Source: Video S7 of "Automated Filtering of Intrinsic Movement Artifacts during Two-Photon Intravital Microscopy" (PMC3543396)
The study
The authors image nervous tissues of living, anaesthetised mice by two-photon microscopy and test an ImageJ macro that scores frames for motion artifacts, discards those above a cutoff and offers further processing options.

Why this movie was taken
To compare processing options on one spinal cord recording from a Thy1-CFP x LysM-eGFP mouse. Blue is CFP in axons; green is eGFP from the LysM reporter (myeloid-lineage cells); red is Qdot 705, injected into a tail vein to label blood vessels. Left: original video. Middle: average intensity projection. Right: maximum intensity projection; both projections are over time, combining frames. Before projection, frames were filtered using automatically generated reference frames, the blue channel as reference and a 55% percentile cutoff. The printed clock runs from 0.6 s to 2 min 15.5 s (the middle clock is garbled in the first frame). Scale bar 25 µm. Whether the cord was injured, and how many frames each projection combines, are not stated.

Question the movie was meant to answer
How do the two projections compare with the original video in noise, visible detail and the appearance of moving objects?

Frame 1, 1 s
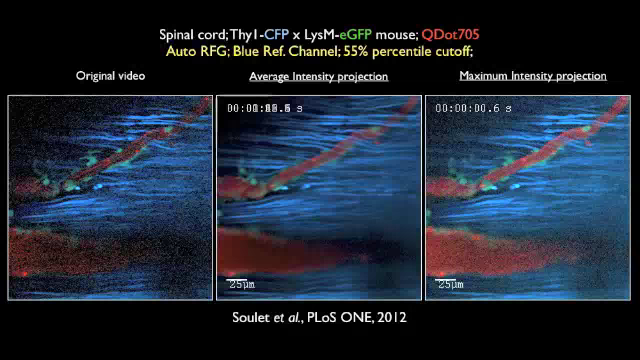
The living spinal cord shown here combines conducting axons, their blood supply and myeloid cells. Thy1-CFP fills a subset of axons, which run in parallel, as expected of a white-matter tract. Qdot 705 circulates in plasma and marks two vessels: a narrow one crossing the axons obliquely and a much wider one, probably a vein, that fades along its length, perhaps as it leaves the focal plane. LysM-eGFP labels myeloid cells, mainly neutrophils, monocytes and some macrophages, which can crawl within vessels or patrol outside them.

At this moment the LysM cells cluster along the narrow vessel, some rounded and others stretched along its wall, with a few in the adjacent tissue. Many look perivascular, but one optical plane cannot exclude cells adhering inside. Most axons appear continuous; a few bright CFP beads near the vessel could be swellings or severed ends, so injury remains unproven.

Breathing and heartbeat shift the cord, so the test is whether filtering and projection preserve real cell behaviour. Already, averaging smooths the grainy vessel and axon signals, while the maximum projection brightens faint axons but also retains noise. Moving cells should blur in the average and leave trails in the maximum; a single frame cannot yet show migration.

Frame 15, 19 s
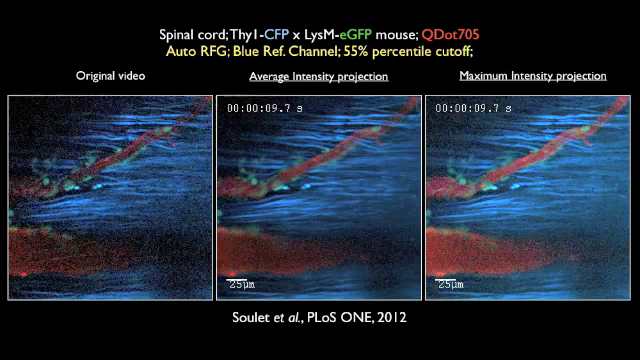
The cord briefly moved and then came back, while its settled cells hardly changed. At about 12 s, before the printed clock reached 5.1 s, the original cut through a different level: the wide vessel suddenly showed bright Qdot-filled plasma and a sharp lower wall, with LysM cells along it, and the axons beneath dropped out. The next frames return to the starting view. Filling or recruitment would not reverse so completely, so this was probably a breath or other body movement shifting the tissue in depth. It supports the earlier idea that this vessel fades because it leaves the focal plane, and shows that LysM cells border both vessels.

A faster cell probably passed too. At about 15 s a thin LysM streak runs along the lumen of the distal narrow vessel and is gone one frame later, as expected of a leukocyte carried by blood and smeared while the scan follows it. The maximum projection keeps a streak there at 5.1 s and shows another before the bend at 9.7 s; the average carries them more faintly. The rounded LysM cells and CFP beads leave no trails, since crawling at several µm per minute would barely register by 9.7 s.

Neither projection carries the displaced view, consistent with the filter rejecting it. The first averaged frame's overlapping clock digits suggest it pooled many time points, making it a poor baseline for smoothing.

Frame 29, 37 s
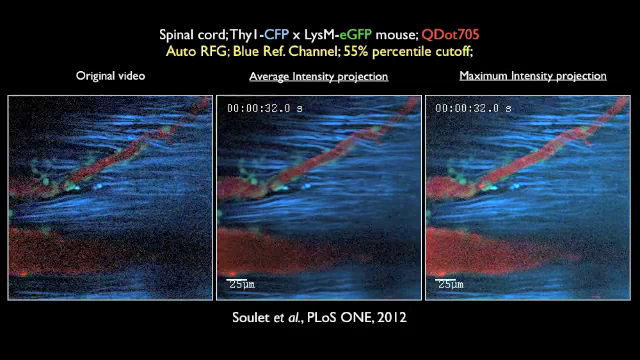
The LysM cells beside the narrow vessel hold position over these 18 s, as adherent or slowly crawling cells would: the rounded cells near its bend and the CFP beads stay put and leave neither blur nor trails in the projections. The cells stretched along the middle of its wall also keep their places but have dimmed since 1 s, while axons appear beside the segment before the bend, where the view was nearly dark. The bend's rounded cells keep their brightness, so bleaching fits poorly; the plane is probably drifting slowly in depth.

One LysM signal behaves differently. At about 21 s a rounded cell lies across the narrow vessel's lumen, then is gone in the next frame while the axons keep their places, probably a leukocyte carried by flow. The maximum keeps it as a clear spot at 14.3 s; the average shows it at about a third of that contrast.

Along the wide vessel's upper wall, LysM signal drops to mainly one spot, and both projections show the loss; the same drift explains this better than several cells leaving together. At about 31 s a brief jolt sharpened only that vessel's lower wall and exposed two LysM cells on it.

The narrow vessel's Qdot lumen is speckled in the original but solid in the maximum, perhaps because passing red cells leave brief plasma gaps; detector noise would also do this.

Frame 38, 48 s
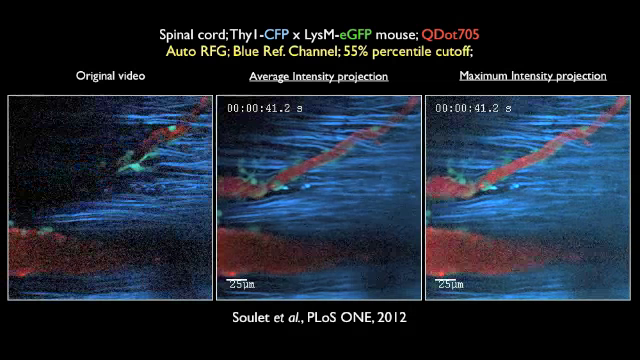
The cord moved in depth again, exposing cells in sharper focus than the usual plane gives. A slight jolt at about 42 s and a stronger one at 46 s displaced only the first-scanned part of the view; at 48 s the original loses much of the narrow vessel and its nearby axons, and a bright, branched LysM cell appears along the remaining segment. In each case one continuous band of scan lines is displaced and the rest stays normal, so the movement is shorter than a scan.

The branched cell is probably not new. Its body and two arms match the cell stretched along this flank of the vessel at 1 s, about 12 µm away, and do not match the rounded cluster at the bend. That cell had been fading as the usual plane drifted, so the jolt probably brings its level back. It may be a monocyte or other myeloid cell lying on the vessel; in inflamed mouse cord, LysM-eGFP cells travel along vessel exteriors, whereas resident perivascular macrophages were eGFP-negative (PMC5865173). LysM cells also reappear along the wide vessel's upper wall, supporting depth drift rather than departure.

At 36.6 s on the clock, the maximum shows a LysM spot in the narrow vessel's lumen before its bend, and the average shows it at about half the contrast; it is gone by 41.2 s. A fainter spot lies close by in the original at about 40 s, so a leukocyte passing in the blood is likely. Both projections omit the jolts, and settled cells look alike in both.

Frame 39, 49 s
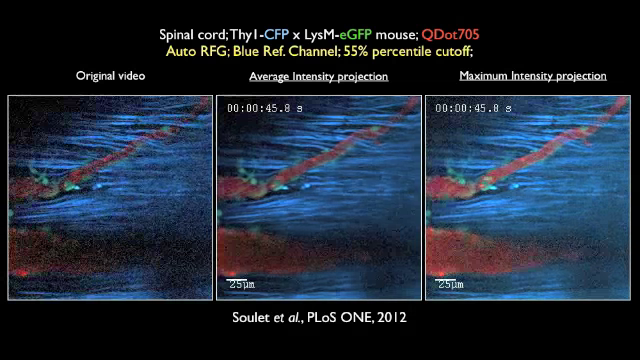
The cord settled back, and its cells look unchanged. The narrow vessel is again Qdot-filled on both sides of its bend, the missing axons have returned, and the LysM cells and CFP beads beside the bend are where they were before. A vessel and many axons could not close and recover together this fast, so this supports tissue motion rather than altered flow or injury.

The branched LysM cell has faded to a weak stretch of signal along the same flank of the vessel, as expected if it lies at a level the usual plane has drifted away from. The bend's rounded cluster is back in its own place and has a different shape, so it is unlikely to have been the source. Meanwhile the bright Qdot spot on the wide vessel's lower wall kept its place, so the displacement caught only part of the scan, probably a brief pulse or breath.

Neither projection shows the branched cell in its sharp form; both kept the settled cells and continuous vessel, with axons clearer than in the grainy original.

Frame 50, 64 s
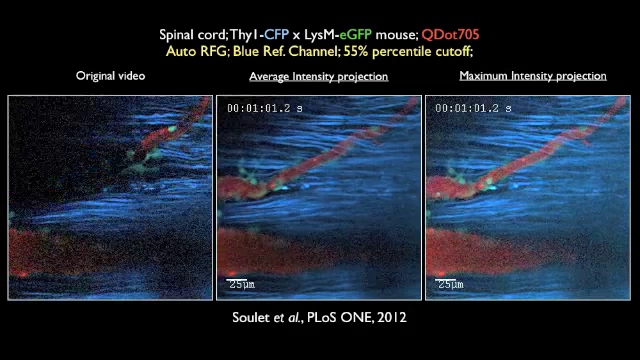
The spinal cord jolted three times over these 15 s, each time catching a different stretch of the scan. At 55 s the wide vessel alone came up bright with Qdot and a sharp lower wall, while the axons and narrow vessel held still; at about 61 s only the distal narrow vessel brightened, at the start of the scan; now, at 64 s, much of the narrow vessel and its axons vanish while the wide vessel's lower-wall spot stays put. These need not be different movements: one brief displacement, probably a breath, would alter whichever structures were being scanned at that moment.

The branched LysM cell has returned beside the remaining vessel segment, in nearly the same place as at 48 s. That suits a resident of the vessel's flank seen whenever its level comes into focus.

Between jolts, the rounded LysM cells and CFP beads hold their places. At 56.6 s the maximum projection adds a bright, elongated LysM signal over the lumen just beyond the bend, with a thin streak along the vessel, probably a passing leukocyte. The average shows it at about half the contrast, while the original as displayed shows no matching cell, perhaps because some recorded frames are not shown. Neither projection carries the jolts.

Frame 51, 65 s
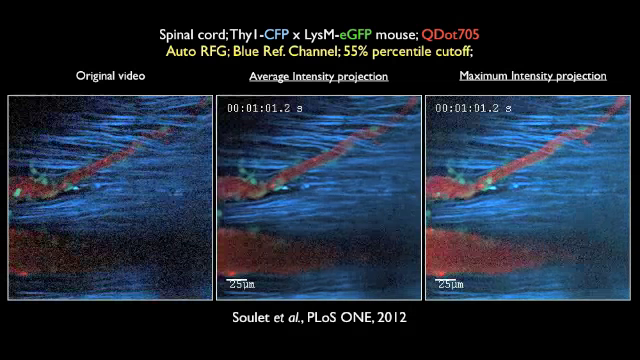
The cord dropped back to its usual level, and a leukocyte is probably passing through its narrow vessel. A bright, compact LysM cell lies in the Qdot-filled lumen before the bend, where no settled cell sits; one frame cannot show its motion. The settled cells came through unchanged: the vessel again carries Qdot through its bend, the missing axons are back, and the rounded LysM cells and CFP beads lie where they were before the jolt. This rules against arrested flow or axon loss.

The LysM cell on the vessel wall well beyond the bend was bright during the jolt and is now dim but in nearly the same place, beside a fainter, patchier stretch of Qdot. The vessel probably slopes there, and the jolt brought that stretch into focus. The branched flank cell has dimmed in the same way, which fits wall-associated cells at another depth.

The projections' clock stays at 1 min 1.2 s. The maximum carries a spot close to the passing cell, and another just beyond the bend; the average weakens both. Both show the distal vessel more continuously than this single frame.

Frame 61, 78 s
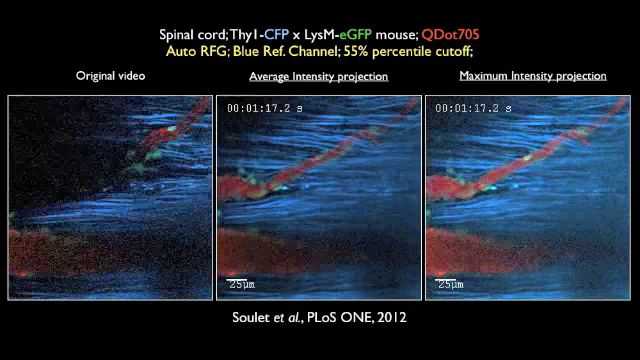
The cord keeps jolting while its settled cells stay put. At about 67 s the distal narrow vessel and its LysM cell brightened, at 74 s the wide vessel's sharp lower wall, and now much of the narrow vessel and its axons have vanished. Each jolt alters a different band of the scan, so these can be one kind of movement sampled at different moments. The branched LysM cell reappears in the same place for a third time, favouring a resident of the vessel's flank over newly arriving cells.

Two LysM cells passed through the lumen. The one before the bend at 65 s was gone about a second later while its rounded neighbours stayed. At about 76 s another compact, bright cell lay in the middle of the narrow vessel, at a spot occupied by plasma in the frame before. Both were probably leukocytes carried in blood, as others have seen LysM-eGFP cells do in mouse cord (PMC5865173). At 1 min 17.2 s the maximum projection keeps the mid-vessel cell as a sharp spot in the same place; the average shows it at less than half the contrast. Neither projection carries the jolt.

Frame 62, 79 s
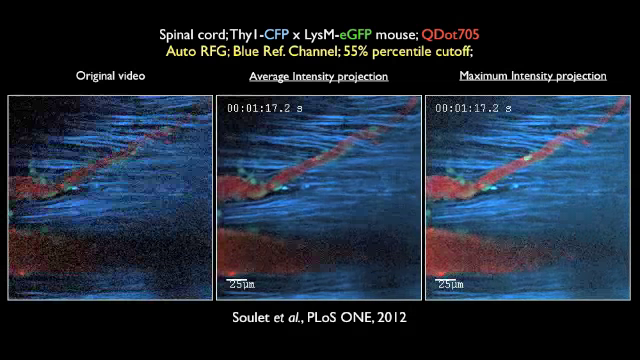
The cord has dropped back to its usual level and its settled cells look unchanged, so this is recovery from tissue motion, not resumed flow. The narrow vessel again carries Qdot through its bend, the missing axons have returned, and the rounded LysM cells and the CFP bead sit beside the bend as before. The axon bundle between the vessels and the wide vessel's lower-wall spot were visible in both views, so the jolt again spared part of the scan.

The branched LysM cell has faded, and the cell on the distal vessel wall remains near the same place, dimmer. That again favours a sloping vessel with wall-associated cells at another depth.

The mid-vessel lumen holds plasma again: the compact LysM cell that the original showed there at 76 s has gone, as expected of a leukocyte passing in blood. The maximum projection still displays it because it combines several moments. Both projections still read 1 min 17.2 s and carry no trace of the jolt.

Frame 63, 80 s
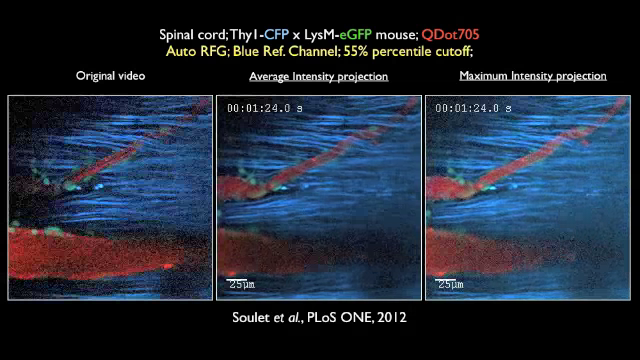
The cord has jolted again, this time during the later part of the scan, so that the wide vessel fills with bright Qdot plasma and a sharp lower wall while the narrow vessel loses its segment before the bend. One vessel gaining signal as part of another loses it within about a second fits a depth shift better than changed flow. The narrow vessel's middle stretch stays in view because it was scanned before the movement began. Beside it, at the edge of the displaced band, the farther CFP bead brightens, as expected if it lies nearer the displaced level.

The wide vessel's upper wall again carries several rounded LysM cells and one larger clump. They were probably there all along, adherent inside or just outside the wall. The branched LysM cell does not appear, because its part of the vessel had already been scanned at the usual level.

At 1 min 24.0 s the compact mid-vessel LysM spot has left the maximum projection, favouring a passing leukocyte over a settled cell. Neither projection carries the jolt.

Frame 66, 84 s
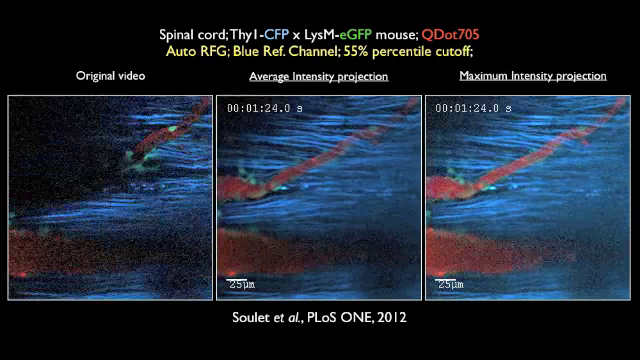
The cord passed back through its usual level and then jolted again, with no sign of cell migration or vessel closure. First the wide vessel's Qdot and wall-associated LysM cells faded, the narrow vessel refilled through its bend, and the farther CFP bead dimmed, as expected of structures at different depths.

Now the jolt falls in the earlier part of the scan: the narrow vessel's middle stretch, its bend and nearby axons have dropped out, and the branched LysM cell has returned for a fourth time, while the wide vessel looks ordinary. This could be the same movement as at 80 s, met about half a scan earlier, rather than a swing in the other direction. The branched cell again lies close to where the flank cell lay at 1 s, and the LysM cell on the distal vessel wall brightens in nearly the same place, so both are probably residents at the level the jolt exposes.

Both projections still read 1 min 24.0 s and show neither displaced view.

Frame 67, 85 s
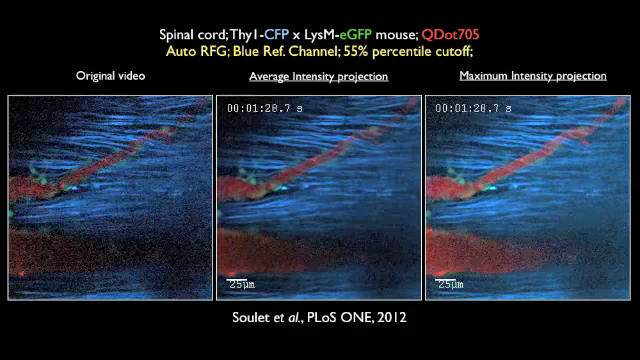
The cord has slipped back to its usual position, and its settled cells look unchanged: the narrow vessel again carries Qdot through the bend, the axons around it have returned, and the rounded LysM cells and CFP beads lie beside the bend as before. Recovery this fast means tissue motion, not reopened flow.

The tissue lost in the jolt had a slanting edge, with axons dropping out first on the side where, at 1 s, few were in view. That suits a plane moving toward a sloping cord surface and recovering within one scan, although some sliding along the axons is not excluded. The branched LysM cell has faded to weak signal along the vessel's flank, so it is probably the cell seen stretched there at 1 s. The bright distal wall cell reappears dimmer and roughly 10 µm away, which a sloping vessel or a small slide could explain.

Over 4.7 s to 1 min 28.7 s, neither projection shows LysM trails or a trace of the jolt, fitting cells that stay put.

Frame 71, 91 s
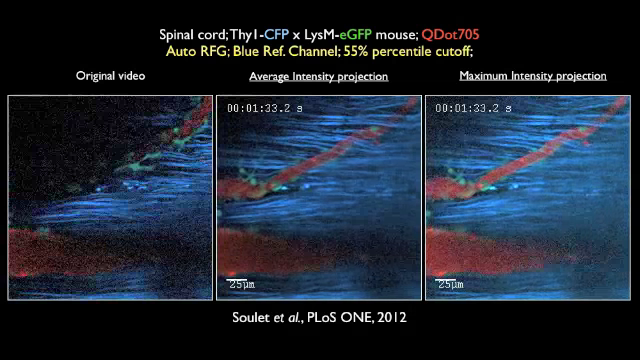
A leukocyte probably swept through the narrow vessel just beyond its bend. At about 87 s a very bright, elongated LysM cell lay across the lumen, with the Qdot signal interrupted around it as if the cell body were displacing plasma. Little more than a second later it was gone and the lumen had refilled, while the axons, CFP beads and rounded LysM neighbours held their places. That makes a depth jolt unlikely, and crawling is far too slow, so transport in blood fits best; its direction is unseen, and its tilted shape may partly reflect motion during the scan.

The cord then jolted again, hiding much of this vessel and its axons and bringing back the branched LysM cell for a fifth time, in nearly the same place and shape as at 48 s, as expected of a resident along the vessel's flank.

At 1 min 33.2 s neither projection shows the jolt, and even the maximum lacks the bright passing cell. Perhaps that frame was rejected or falls outside this time window, so a missing transient is not proof that no cell passed.

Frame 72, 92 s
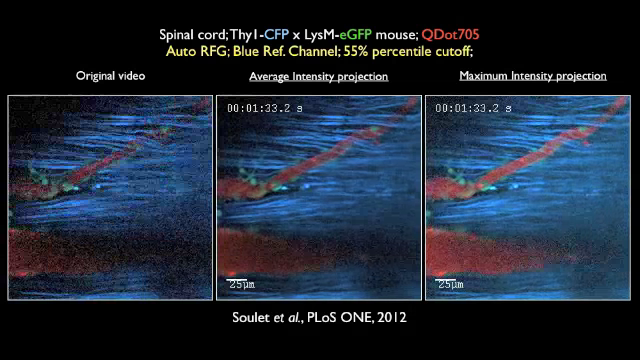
The cord settled back to its usual level within about a second, so its cells were displaced, not changed. The narrow vessel again carries Qdot through its bend, the axons around it have returned, and rounded LysM cells sit beside the bend as before. The lumen just beyond the bend holds no bright LysM cell, consistent with the leukocyte having been swept on.

A group of CFP beads lay next to the branched LysM cell during the jolt and disappeared with it. These could be axonal swellings or fragments at another depth. They are not simply the familiar beads shifted along the tract, because the farther familiar bead was visible beside them in the same view, within a few µm of where it lies now. That also limits how far this part of the cord can have slid, and supports a change of depth. Beads near myeloid cells would suit damaged axons, but do not prove injury.

Both projections, still at 1 min 33.2 s, show no trace of the jolt.

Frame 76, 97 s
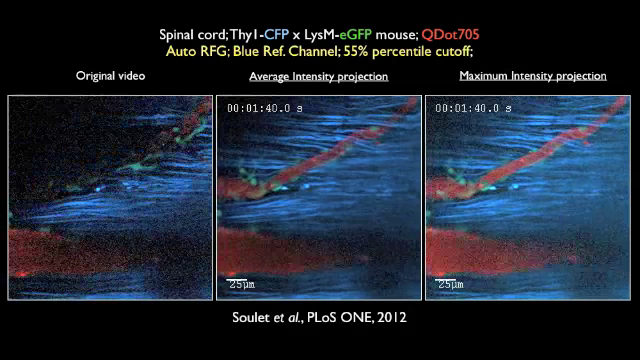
Another leukocyte probably passed through the narrow vessel, this time before its bend: at about 93 s a rounded LysM cell lay within the Qdot-filled lumen and was gone about a second later, while the neighbouring LysM cells and CFP beads held their places. Transport in blood fits best, though a brief depth change could do the same.

After a few steady seconds the cord jolted again, hiding most of this vessel and its axons. The branched LysM cell returned for a sixth time, with a second elongated one along the distal vessel's flank. A compact CFP bead and a dim LysM signal remain close to where the farther bead and the bend cluster normally lie. The bend cluster and the branched cell are therefore probably in view together as separate structures, and the branched cell keeps the shape of the one stretched along the flank at 1 s. A monocyte on the vessel wall is a fair guess; resident perivascular macrophages were LysM-eGFP-negative in one study of mouse cord (PMC5865173).

At 1 min 40.0 s the projections omit the jolt, but the maximum keeps a spot close to where the passing cell lay; the average shows it at about a third of that contrast.

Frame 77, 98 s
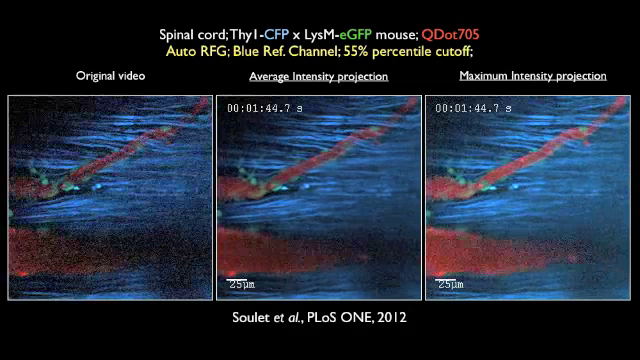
The cord has settled back to its usual level, and its cells and vessels look unchanged. The narrow vessel again carries Qdot through its bend and the missing axons have returned, while the axon bundle between the vessels and the LysM cell on the wide vessel's upper wall barely shifted.

The return strengthens the comparison I made at 97 s. The farther CFP bead and the bend's LysM cluster lie within about 5 µm of their likely counterparts during the jolt, and the nearer bead reappears between them. The branched LysM cell has faded and its neighbouring beads have gone. This favours a separate flank cell at another depth over a displaced bend cluster. The distal wall cell still reappears roughly 15 µm from the jolt's bright LysM signals, so either those are different cells or the cord also slid unevenly.

At 1 min 44.7 s both projections keep the settled cells and omit the jolt. The maximum gives the narrow vessel a slightly wavier outline, perhaps from small movements that passed the filter.

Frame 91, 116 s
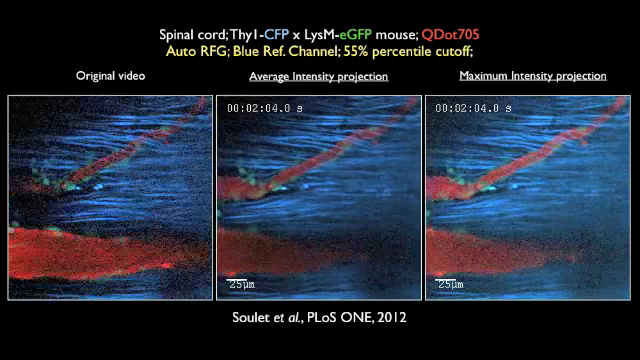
The cord jolted three times during the later part of the scan, each time exposing the wide vessel, while the settled LysM cells by the bend held position. At about 103 s the wide vessel filled with bright Qdot and LysM cells showed on its upper wall, with the narrow vessel intact; at about 110 s mainly its lower part sharpened; both recovered within a frame or two. Now it is filled across its whole width, rounded LysM cells line its upper wall and the narrow vessel loses its segment before the bend, repeating the 80 s view. The differing extent follows from where in the scan each movement began. They come five displayed frames apart, about 6 s, as the jolts at 84, 91 and 97 s did, which suits a regular cause such as breathing.

A compact bright Qdot spot near the vessel's far end appears in nearly the same place in each jolt, suggesting label fixed at the wall, perhaps taken up by endothelium or a phagocyte. A small branch joining there is another possibility, since the 12 s jolt showed Qdot trailing away from this spot.

Between jolts, at about 107 s, a LysM cell briefly appeared in the narrow vessel's lumen before the bend. At 1 min 55.5 s the maximum projection shows a spot nearby and the average one at about half the contrast; both lose it by 2 min 0.0 s. This fits a passing leukocyte. Neither projection carries the jolts.

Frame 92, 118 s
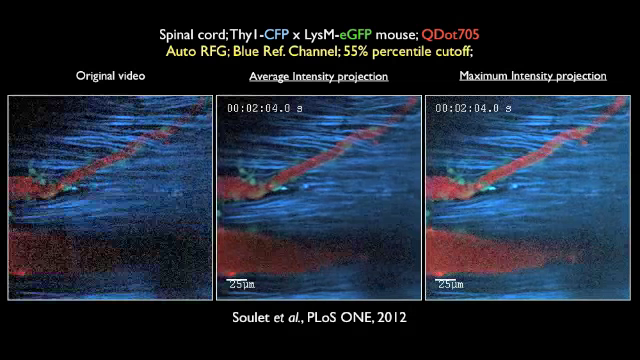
The cord has settled back to its usual level, and its settled cells look unchanged. The narrow vessel again carries Qdot up to its bend, the axons below that segment have returned, and a small LysM signal reappears at their edge. The wide vessel meanwhile loses its bright plasma, its upper-wall LysM cells and the compact Qdot spot near its far end. The rounded LysM cells and nearer CFP bead by the bend hold position, while the farther bead dims as before.

Where the wide vessel's far end filled during the jolt, the usual plane now shows neither Qdot nor axons, only a dark band. Blood absorbs and scatters light, so the vessel may lie above this plane and shade the axons below. If so, it is probably a surface vein, and these jolts bring a shallower level into view; displaced or unlabelled tissue could also look dark.

Both projections still read 2 min 4.0 s and omit the jolt.

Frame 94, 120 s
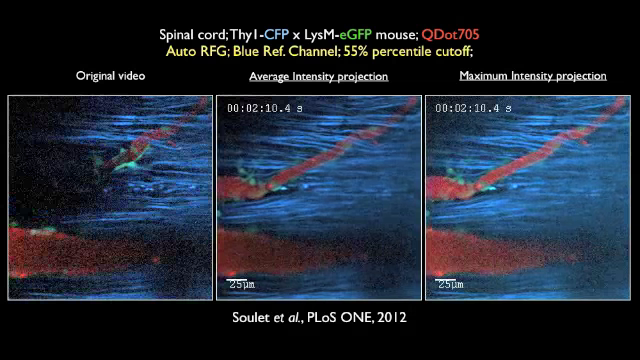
The cord has jolted again in mid-scan, and one displaced band now spans both of the views seen separately before. Much of the narrow vessel and the axons beside it drop out and the branched LysM cell appears along what remains, while the upper part of the wide vessel brightens with Qdot and shows LysM cells along its wall. About a second earlier, the usual view was intact.

Both changes within one continuous band suggest a single movement, sampled at different scan lines from jolt to jolt, although the cord could also swing within a scan. If the plane moved shallower, the axon-free gap might lie above the curved white matter. The branched cell's body and arms again match the one stretched along this flank at 1 s, within a few µm. That cell had faded strongly from the usual plane, yet here it is bright and in place, so it has probably not left the wall; the usual plane has drifted away from it.

The compact Qdot spot returns near the wide vessel's far end, again suggesting fixed or internalised label rather than flowing plasma. At 2 min 10.4 s, neither projection shows the jolt; both retain the settled LysM cells and continuous narrow vessel.

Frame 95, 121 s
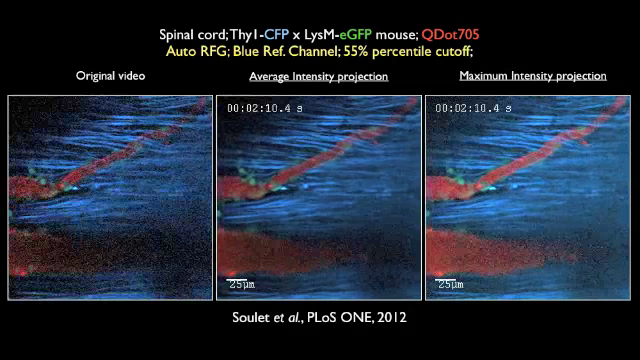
The cord has returned to its usual level in about a second, undoing both parts of the last jolt together. The narrow vessel again carries Qdot through its bend with axons on either side, while the wide vessel loses its bright plasma, most of its upper-wall LysM signal and the compact spot near its far end. Joint reversal fits one tissue movement, probably a breath, since breathing causes most movement of the cord in anaesthetised mice (PMC7187339).

The branched LysM cell has faded to a trace along the vessel's flank, and the rounded LysM cells and nearer CFP bead are back beside the bend. The vessel remnant seen during the jolt lies along the line of the restored vessel, so a large sideways slide across it is unlikely; a slide along its length is not excluded. A flank cell that the usual plane now barely reaches remains the best explanation.

Both projections still read 2 min 10.4 s and omit the jolt. The maximum fills the wide vessel's fading end farther than the average, probably by keeping brief bright plasma signal or noise.

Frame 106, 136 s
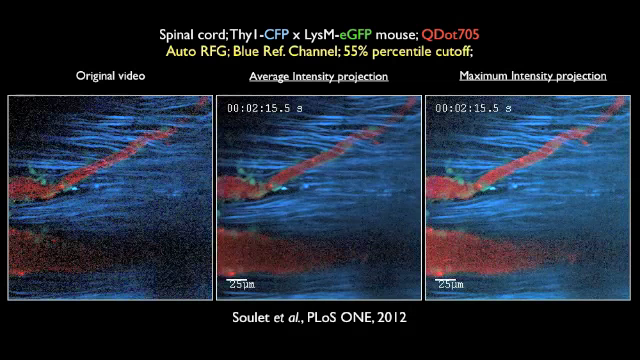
The cord stayed near its usual level, and its settled cells ended where they began. The rounded LysM cells and CFP beads beside the bend held position, and the narrow vessel remained Qdot-filled. Only the wide vessel shifted: its Qdot briefly reached farther along the lower wall, with LysM signal clearer on the upper wall, then partly faded. With the bend steady, a small depth movement probably explains this better than changed filling. After that the original repeats almost the same noise, so it may be a held last frame, and its stillness says little about the cells.

Compared with 1 s, the cells along the narrow vessel's middle flanks are much dimmer, while axons fill the once-dark area beside the segment before the bend. The rounded cell by the bend kept its brightness, so slow depth drift explains this better than bleaching or departure.

At the final 2 min 15.5 s, the average shows vessels and axons most smoothly but dilutes brief signals. The maximum strengthens faint axons and the wide vessel's far end, at the cost of a brighter background. Neither shows trails of settled LysM cells. Most probable blood-borne cells survived as sharp spots in the maximum and weaker ones in the average, and at least one reached neither, so these projections suit settled cells better than fast leukocytes. The lasting beads still do not prove injury.

